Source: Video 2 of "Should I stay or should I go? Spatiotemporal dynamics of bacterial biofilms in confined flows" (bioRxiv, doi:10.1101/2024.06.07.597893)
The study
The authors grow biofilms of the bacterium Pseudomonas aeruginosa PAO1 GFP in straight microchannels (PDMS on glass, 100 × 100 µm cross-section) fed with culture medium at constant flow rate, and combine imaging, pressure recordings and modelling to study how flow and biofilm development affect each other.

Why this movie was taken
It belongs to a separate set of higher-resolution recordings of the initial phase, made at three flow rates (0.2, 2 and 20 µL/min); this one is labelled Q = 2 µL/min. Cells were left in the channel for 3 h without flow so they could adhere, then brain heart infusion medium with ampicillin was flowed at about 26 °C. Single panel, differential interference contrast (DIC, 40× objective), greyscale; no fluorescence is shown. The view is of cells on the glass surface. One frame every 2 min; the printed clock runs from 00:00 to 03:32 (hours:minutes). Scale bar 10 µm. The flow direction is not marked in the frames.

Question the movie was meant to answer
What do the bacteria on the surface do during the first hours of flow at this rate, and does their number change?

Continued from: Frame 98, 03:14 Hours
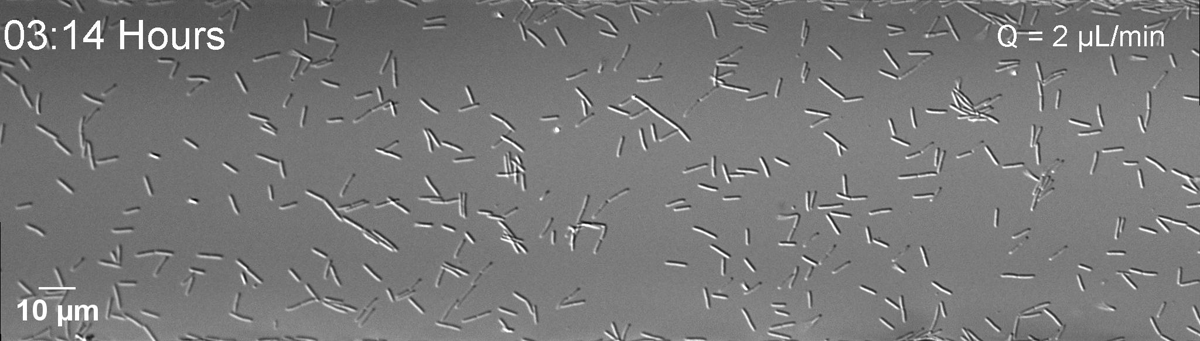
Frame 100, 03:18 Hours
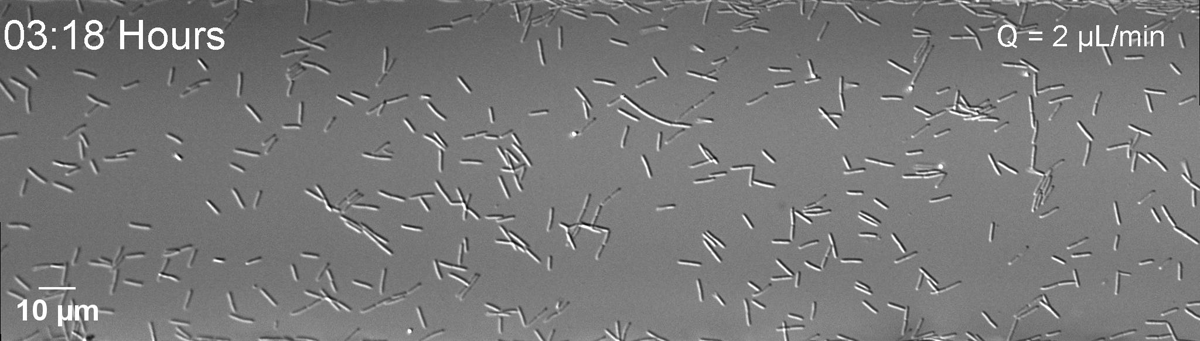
The surface cells are assembling longer linked groups by joining end to end, and these withstand flow even when lying across it. Toward the crowded end, rods that were separated at 03:14 form a straight chain of nearly 30 µm across the channel by 03:16, too fast for growth. By 03:18 it has buckled and staggered, yet stays in place; several anchored cells probably share the drag.

Right of mid-channel, the thick chain's leading pole slows to little more than 1 µm per two minutes while its body bends into an arc. Its tail now meets other rods, which may hold it back while the front pulls.

Left of mid-channel, the long chain persists, but its sparse-side end splays into crossing rods. Elsewhere a constricted pair apparently shifts about 6 µm toward the crowded end, still joined. Beside a small raft, a cell tips up by 03:18 with its blurred body trailing toward the sparse end, again modestly supporting my flow-direction guess. The branched group below mid-channel persists, and total numbers barely change.

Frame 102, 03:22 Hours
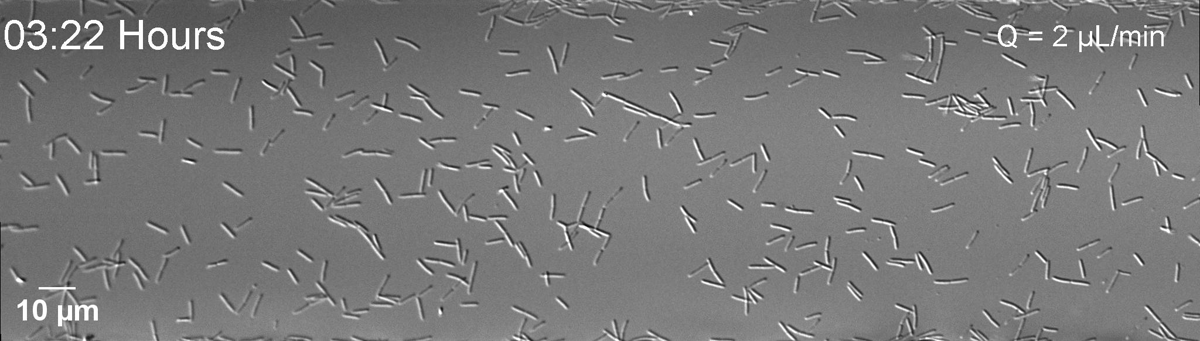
The surface cells are breaking up their long chains, while compact groups hold their place. The straight chain toward the crowded end loses its middle by 03:20, leaving a star and a small bundle, so the shared anchoring I inferred was brief. The long chain left of mid-channel likewise parts into a fan and a staggered row, both still on the same patch.

Right of mid-channel, the arched chain straightens under apparent tension: its tail stays against neighbouring rods while the leading pole speeds up again, to about 2–3 µm per two minutes. The chain itself lengthens only about 2 µm, roughly what growth plus straightening allow; a separate rod now overlaps its tail and a short one lies along its flank, so the longer outline comes mainly from neighbours joining, with sliding possible but not needed.

Nearby, a constricted cell about 7 µm long becomes two half-length daughters by 03:22, roughly 6 µm apart centre to centre; a rod touching it near mid-cell now borders the gap. The criss-crossed cluster toward the crowded end and the mid-channel branched group persist. Total numbers barely change.

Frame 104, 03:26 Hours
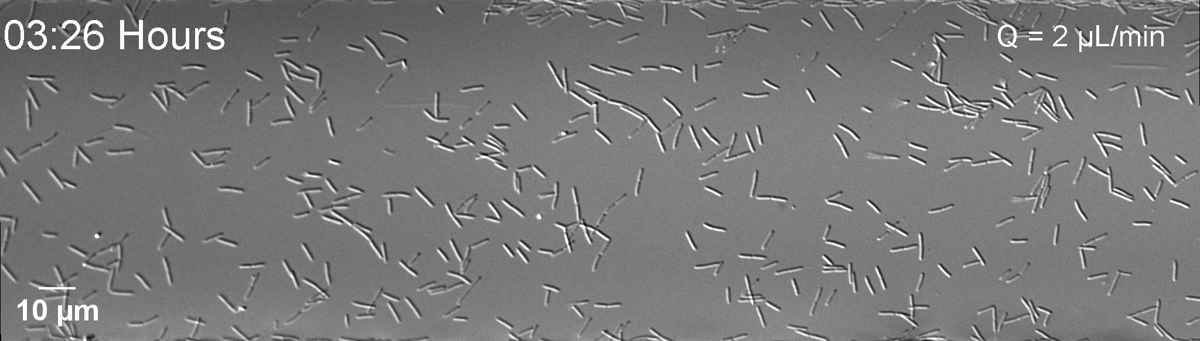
The surface cells are turning a hauling chain into a linked group. Right of mid-channel, the chain's leading pole hardly advances by 03:24, then meets rods at its sparse-side end. By 03:26 it has buckled into a staggered string of about 35 µm, far too much lengthening for growth, so recruitment and sliding explain it. Above it a loose file of rods lines up end to end, while at its tail the zigzag opens into a spaced row of roughly parallel cells, so contacts form and break side by side.

Division continues: left of mid-channel, a constricted cell about 8 µm long becomes two half-length daughters by 03:24, centres nearly 6 µm apart. Toward the crowded end, one upright cell holds its spot from 03:24 to 03:26, another sign of firm polar attachment. Streaks along the channel suggest cells still being carried past, so exchange with the flow remains possible. The mid-channel branched group persists, and total numbers barely change.

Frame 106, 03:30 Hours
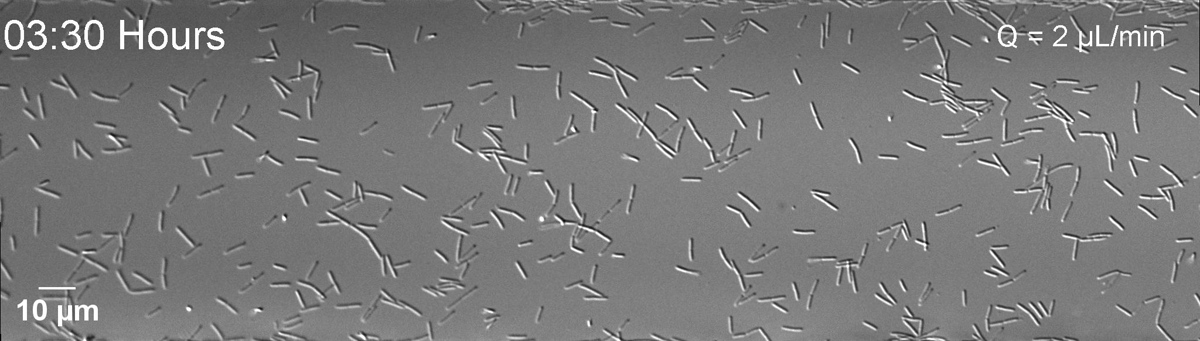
The surface cells are breaking their longest linkages again while some smaller groups hold, so the string right of mid-channel was less durable than my last note implied. By 03:28 it has parted near its middle. One half folds into a V and keeps its place to 03:30. The loose file above it closes into a small side-by-side raft, then splays.

Toward the crowded end, a zigzag of touching rods separates within two minutes, while a neighbouring fan gains a rod and rearranges into an L-shaped file. Exchange this fast again suggests pilus-driven twitching with weak contacts. In the bundle just below, most rods stay put: one cell with a blurred, sparse-side end at 03:26 lies flat by 03:28, and another beside it trails the same way from 03:28 to 03:30, so polar attachment remains reversible yet flow-resistant. Next to them, a constricted pair kinks at its septum without parting.

The mid-channel branched group persists, and total numbers barely change.

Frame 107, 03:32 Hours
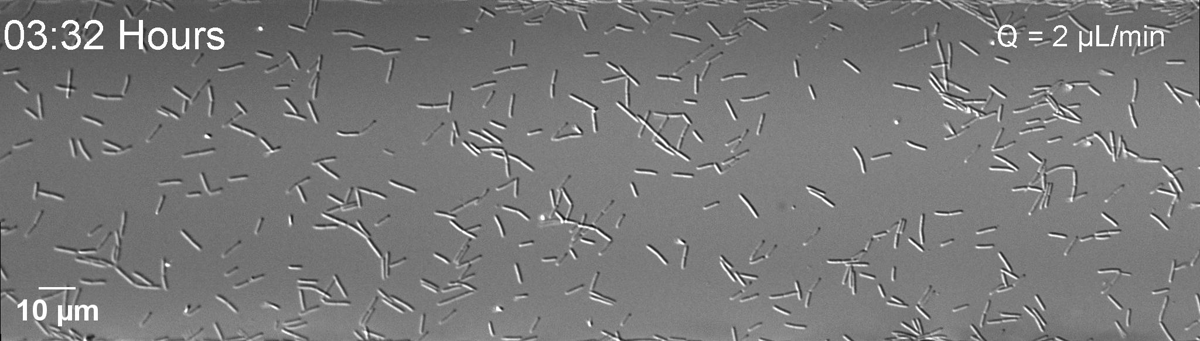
The surface cells end the movie still dividing and trading contacts, with anchored groups but no compact, many-layered microcolony. Toward the crowded end, one joined pair shows a gap between half-length halves by 03:32, while the constricted pair just below it stays joined in place. The L-shaped file opens into an arch with several blurred, probably tilted cells, and a T-shaped group loses two of its rods. The criss-crossed cluster between them holds, its long curved cell now meeting a neighbouring pair end to end. The mid-channel branched group also persists on the spot it has held since 00:00, and a larger overlapping cluster toward the crowded end has kept its place and grown for about half an hour.

Over the whole movie, rods increase from about 110 to between 400 and 500, four- to fivefold, a net doubling about every 90 minutes. If the 50-minute doublings held throughout, about four generations would have given nearly a twentyfold rise, so many daughters probably left the view by detaching, or crawling away, with some arrivals offsetting this. At this flow rate growth therefore wins clearly, at little more than half its potential rate, and most remaining cells stay mobile.

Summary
*P. aeruginosa* colonises this surface through growth, division, pilus-driven crawling (inferred, since pili are invisible here) and exchange with the flow. At 00:00 about 110 scattered rods lie on the glass. By 00:28 they are elongating, dividing and moving. Individual cells imply doubling times near 50 minutes, with no ampicillin-induced filamentation. Daughters part within minutes or stay joined for most of a generation, then usually disperse. Early crawling leans strongly toward one end of the view; the bias fades and is gone in the last 40 minutes. That end starts nearly bare and, despite dips around 01:24 and 02:32, nearly catches up with the rest by 03:32. Upright or tilted cells are present from the start and easier to find from about 02:06; several later lie flat, so polar attachment is reversible yet resists this flow. From 03:08 rods link into chains of 20–35 µm, some breaking within minutes. By 03:32 there are 400–500 rods, mostly mobile and in one layer, with a few anchored groups but no compact microcolony.

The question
The bacteria grow, divide, crawl, change posture and repeatedly join and leave loose groups, and their number rises four- to fivefold, doubling about every 90 minutes. This movie answers the behaviour and direction of change clearly. It answers the balance only partly: 50-minute doublings would have given nearly twentyfold, so losses offset about half of growth, if that rate held. Detachment and crawling out of view cannot be separated at two-minute intervals, nor landing from crawling in. Flow-carried streaks (02:42–02:44) make exchange plausible. In the companion recordings, cell-covered area rises about twofold at 0.2 µL/min and nearly fourfold at 20, so stronger flow does not simply clear the surface; each is a single recording with its own starting density.

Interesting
1. End-to-end chains form faster than growth allows (03:14–03:16), and one advances pole-first (03:06–03:22). Poles may be sticky, with front cells hauling the others. Confidence: high for assembly, moderate for pili. Test: faster imaging of *pilA* and *pilT* mutants, with labelled pili.

2. Tilted cells mostly trail blurred ends toward the sparse end, and early crawling leans the same way (35 of 38 longer steps by 00:30). Drag may orient anchored cells and bias weak crawling until pili strengthen; pilus activity is reported to rise after surface contact (PMC5385500). Crawling leans the same way at 20 µL/min and the opposite way at 0.2. Confidence: high for the bias, low for its cause, because flow direction is unmarked. Test: reverse the flow, and compare *pilA* mutants.

3. One mid-channel spot holds a knot of cells from 00:00 to 03:32 without ever emptying, while its outer members turn over. Deposited polysaccharide such as Psl, a stuck founder cell or a surface defect might retain visitors. Confidence: high for retention, low for cause. Test: Psl lectin staining, *psl* mutants, and re-imaging the same spot after cleaning and reseeding.

